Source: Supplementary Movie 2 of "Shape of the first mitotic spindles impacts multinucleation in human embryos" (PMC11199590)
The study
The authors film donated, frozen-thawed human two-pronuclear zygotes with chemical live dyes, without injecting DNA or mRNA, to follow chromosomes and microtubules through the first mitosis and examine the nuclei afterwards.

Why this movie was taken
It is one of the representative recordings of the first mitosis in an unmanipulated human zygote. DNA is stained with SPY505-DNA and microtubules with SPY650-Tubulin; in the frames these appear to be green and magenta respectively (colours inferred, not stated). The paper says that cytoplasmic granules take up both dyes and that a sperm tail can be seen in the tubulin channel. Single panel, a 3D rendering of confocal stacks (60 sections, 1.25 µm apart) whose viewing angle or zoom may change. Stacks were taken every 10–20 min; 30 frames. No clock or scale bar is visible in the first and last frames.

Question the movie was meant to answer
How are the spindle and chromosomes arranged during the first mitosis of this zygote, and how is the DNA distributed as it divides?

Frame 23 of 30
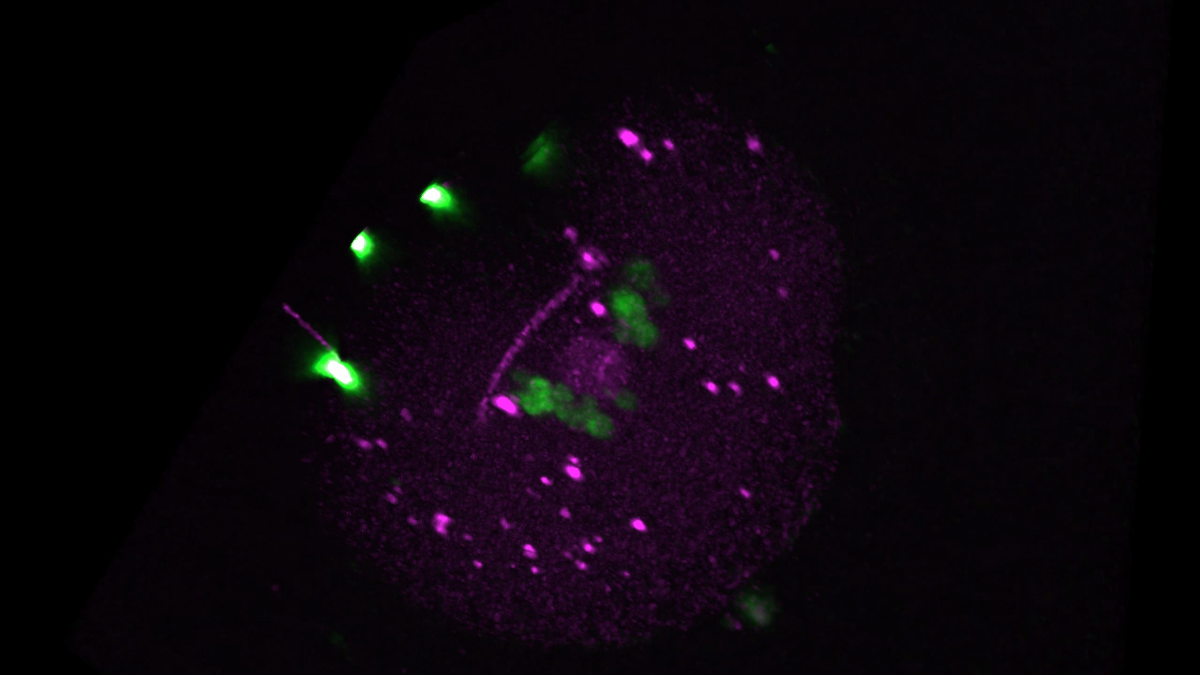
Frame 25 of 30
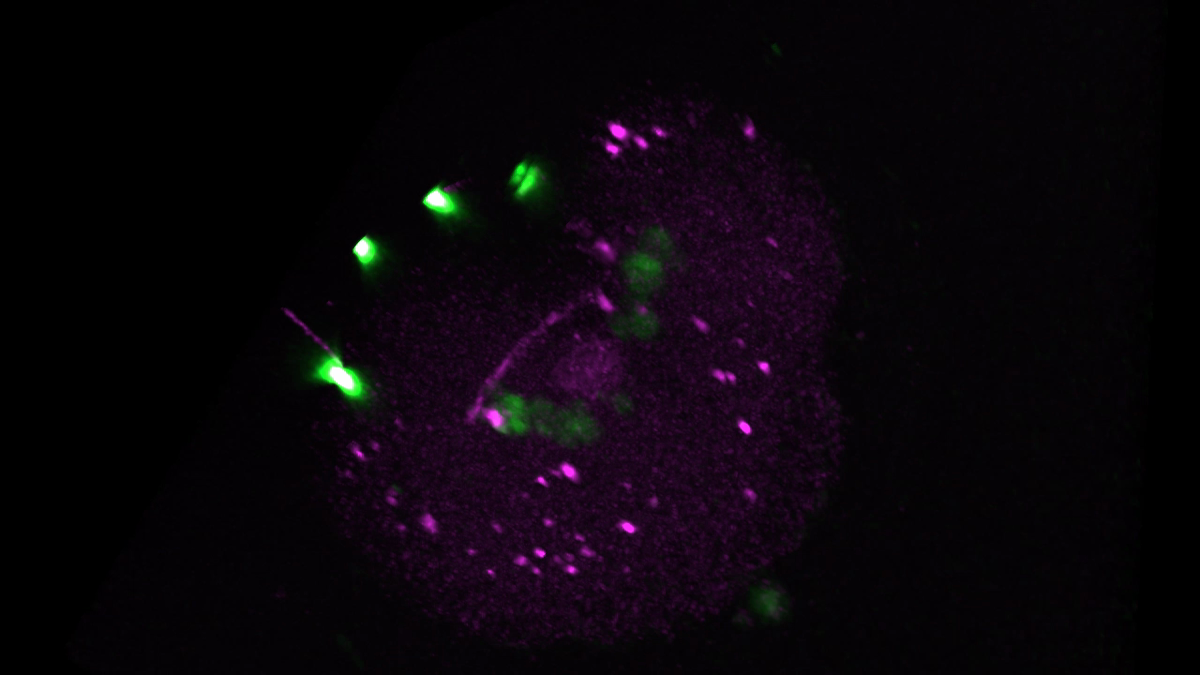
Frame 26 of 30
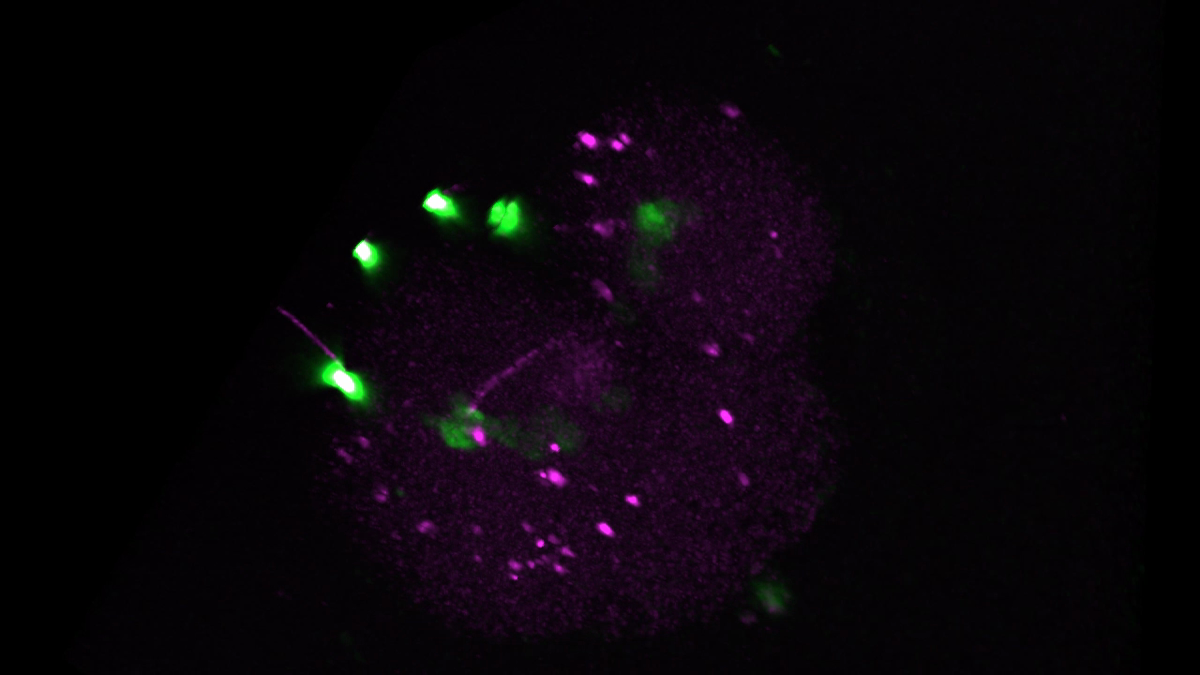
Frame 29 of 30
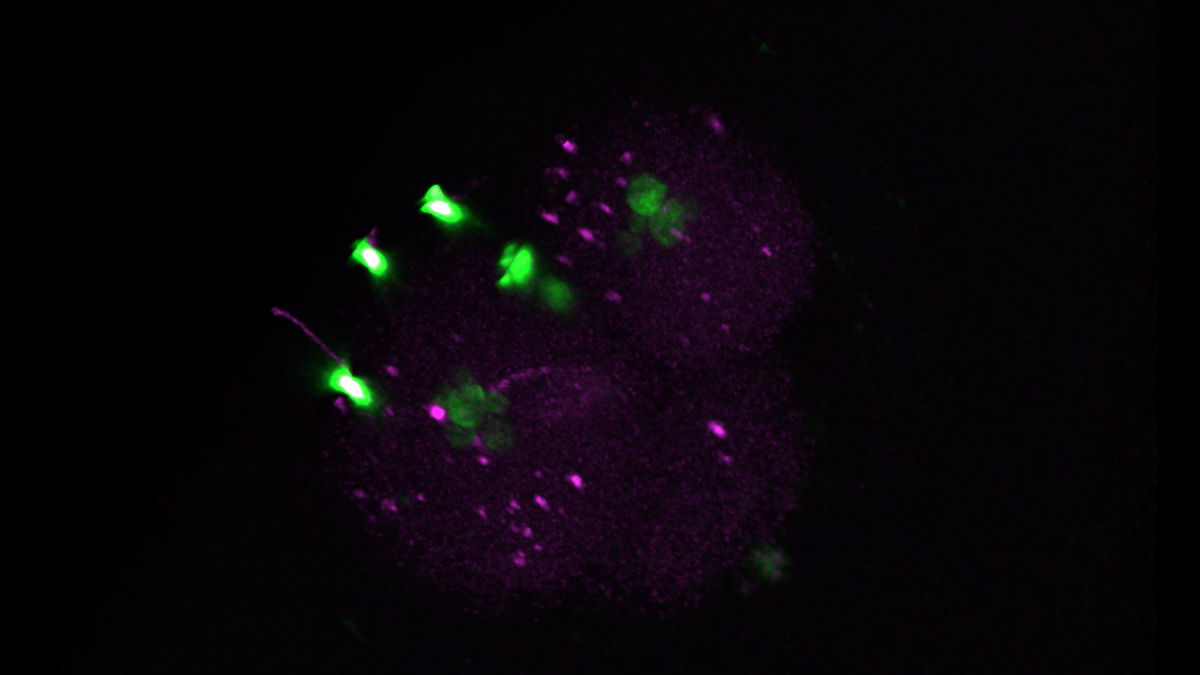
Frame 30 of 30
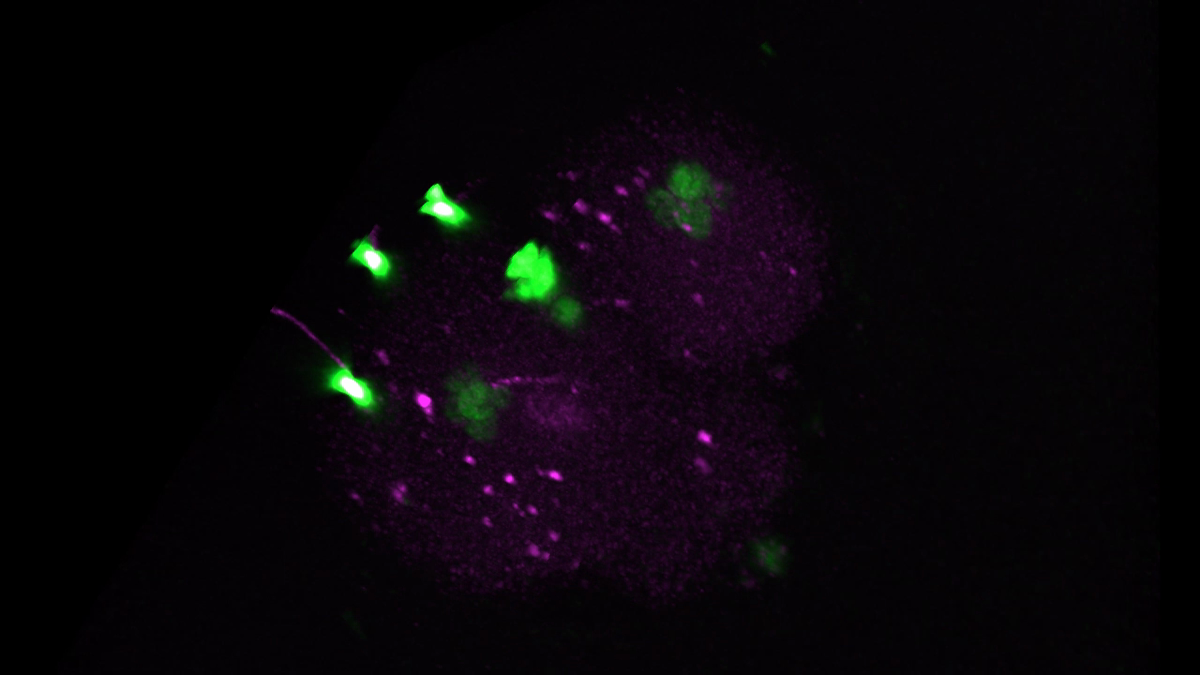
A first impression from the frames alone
Genome sharing may be decided after anaphase: a set pulled to its own pole is apparently drawn back to its neighbour as the second cleft forms. Seen: three sets separate at frames 17-20. The far sperm-side set becomes the pale end of a stretched chain (frames 25-27). It then shifts toward the brighter set near the sperm tail and joins one bunch of beads (frames 28-30) while a cleft isolates a third body with no visible nucleus. Established: tripolar zygotic division and anucleate blastomeres are known. Inference: which cell receives a set may depend on late nuclear movement (chromatin ties, asters, flow or squeezing by the cleft) rather than on spindle pole number alone. A stray tripolar division could then yield two nucleated cells, one of them holding two sets.

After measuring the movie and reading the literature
Three chromosome groups end up in two cells
In one filmed human zygote, chromosomes pulled into three groups ended in two DNA-containing cells beside a third body with no visible nucleus, but the group that joined its neighbour was never seen inside that third body, so a late rescue from it is not shown.

What could not be tested comes first: there is one rendered view, no membrane marker, nothing after frame 30, and only 1 multipolar embryo among the movies opened (0 of 5 others). The one available test of the reader's main claim came out against it.

This human zygote built a Y-shaped plate and split its chromosomes three ways: one set went up and two went to the side carrying the sperm tail. The reader thought one lower set was drawn back to its neighbour while a second cleft cut off a third body.

The end state is there. By frames 29-30 the lower left cell holds one bunch of small nuclei, the upper cell holds another, and the lower right body shows no nucleus. The chain's right edge moves from x=630 at frame 25 to 575 at 26 and 511 at 28, over five distinct time points. 

The 'drawn back' part is not shown. Up to frame 25 the two lower sets form a chain of about 100 px. It stretches to 130 px at frame 26 and shortens to 77 px at 28; by eye the near set moves left first and the far set follows. When the seam is first measurable, at frame 26 near x=635, the main pale set is already about 60 px on the nucleated side. 

Some measurements leave room for other readings. Before the cleft, the far set's edge lay near the later seam. One pale bead near the seam was lost from view after frame 28. Segmented green stays at 128-148k, but corrected green drops 18% from frame 26 to 28, so loss or dimming is not excluded. In favour of ordinary gathering, the upper cell, with one set, also strings out and compacts (53, 101, then 55 px).

A weak third pole is a plausible but untested cause. The paper shows one stained multipolar spindle with a gamma-tubulin-negative pole, yet calls the three poles stable until anaphase. It reports 4 of 5 multipolar embryos cleaving normally and all 5 multinucleate, and draws three sets entering two cells. Fig. 1b stops before the later cleft.

The nearest known result is in cattle: two of two filmed two-pronuclear zygotes with multipolar division formed an anuclear blastomere, one beside a mononucleated and a multinucleated cell. A second bovine study counts such cells. What is left as new is one human example in which two neighbouring chromosome sets can be followed into one bunch as the extra cleft appears. Original 3D stacks with a membrane marker would decide the rest.

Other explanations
1. Late rescue, the reader's version (set began on the third body's side and was pulled or squeezed out): for, the far set's right edge at frames 20-25 is near the later seam, and it moves left as the seam appears; against, its main mass is about 60 px inside when the seam is first measurable and no bead is seen crossing. About 15%. 
2. Viewing effect (rotation, depth or dimming makes the far set seem to join or vanish): for, one rendered view, pale beads that may be deep, an 18% drop in corrected green at frame 28 and one bead lost from view; against, a stepwise leftward shift, segmented green of 128-148k, no green in the third body, and sperm landmarks moving only a few px per step. About 20%. 
3. The third body is a transient lobe, not a separate cell: not excluded, since the movie ends at frame 30 without a membrane marker; compatible with the main order of events. 
4. Repeated frames or saturation: rejected for the shift, which spans distinct frames. Remainder about 5%.

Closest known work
Nearest: PMC9528162 (opened in passages), bovine. Both filmed two-pronuclear zygotes that underwent multipolar division formed an anuclear blastomere; one also gave a mononucleated cell and a multinucleated cell with an extra chromosome copy. 9 embryos (36%) carried an anuclear blastomere; the authors say cytokinesis can be uncoupled from karyokinesis. Same: outcome and general principle. Different: cattle, and that zygote used two private parental spindles; the authors did not capture a tripolar spindle live. Left as new: one human example with a Y plate, where two neighbouring sets can be followed into one bunch as the cleft appears. 
PMC10036495 (opened in passages): bovine multipolar division is associated with smaller anuclear and multinuclear blastomeres; no anuclear ones after bipolar division; no spindle tracking. 
PMC9643329 (opened in passages): live human first mitosis with multipolar segregation; no anuclear body or regrouping in the passages read. 
PMC5575028 and PMC10544495 (opened in passages): human tripolar mitosis sharing the genome among three lineages; no regrouping in the passages read. 
PMC5982554 (not opened; abstract): human blastomeres with no apparent nucleus and clinical outcome.

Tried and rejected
Frame differencing for repeats. Threshold extent of the lower group at frames 29-30, rejected because an extra-embryonic bright body merged into it. Upper-group extent at frame 26 (75 px) may miss pale beads near the cleft, so it is not used. Outline concavities as a cleft measure, rejected as noisy; row minima of smoothed tubulin used instead, which find little before the cleft (frames 22-24) and a seam later. Summed green as a test of loss, inconclusive because two ways of summing disagree at frame 28. Other movies as controls for the event: none is multipolar.

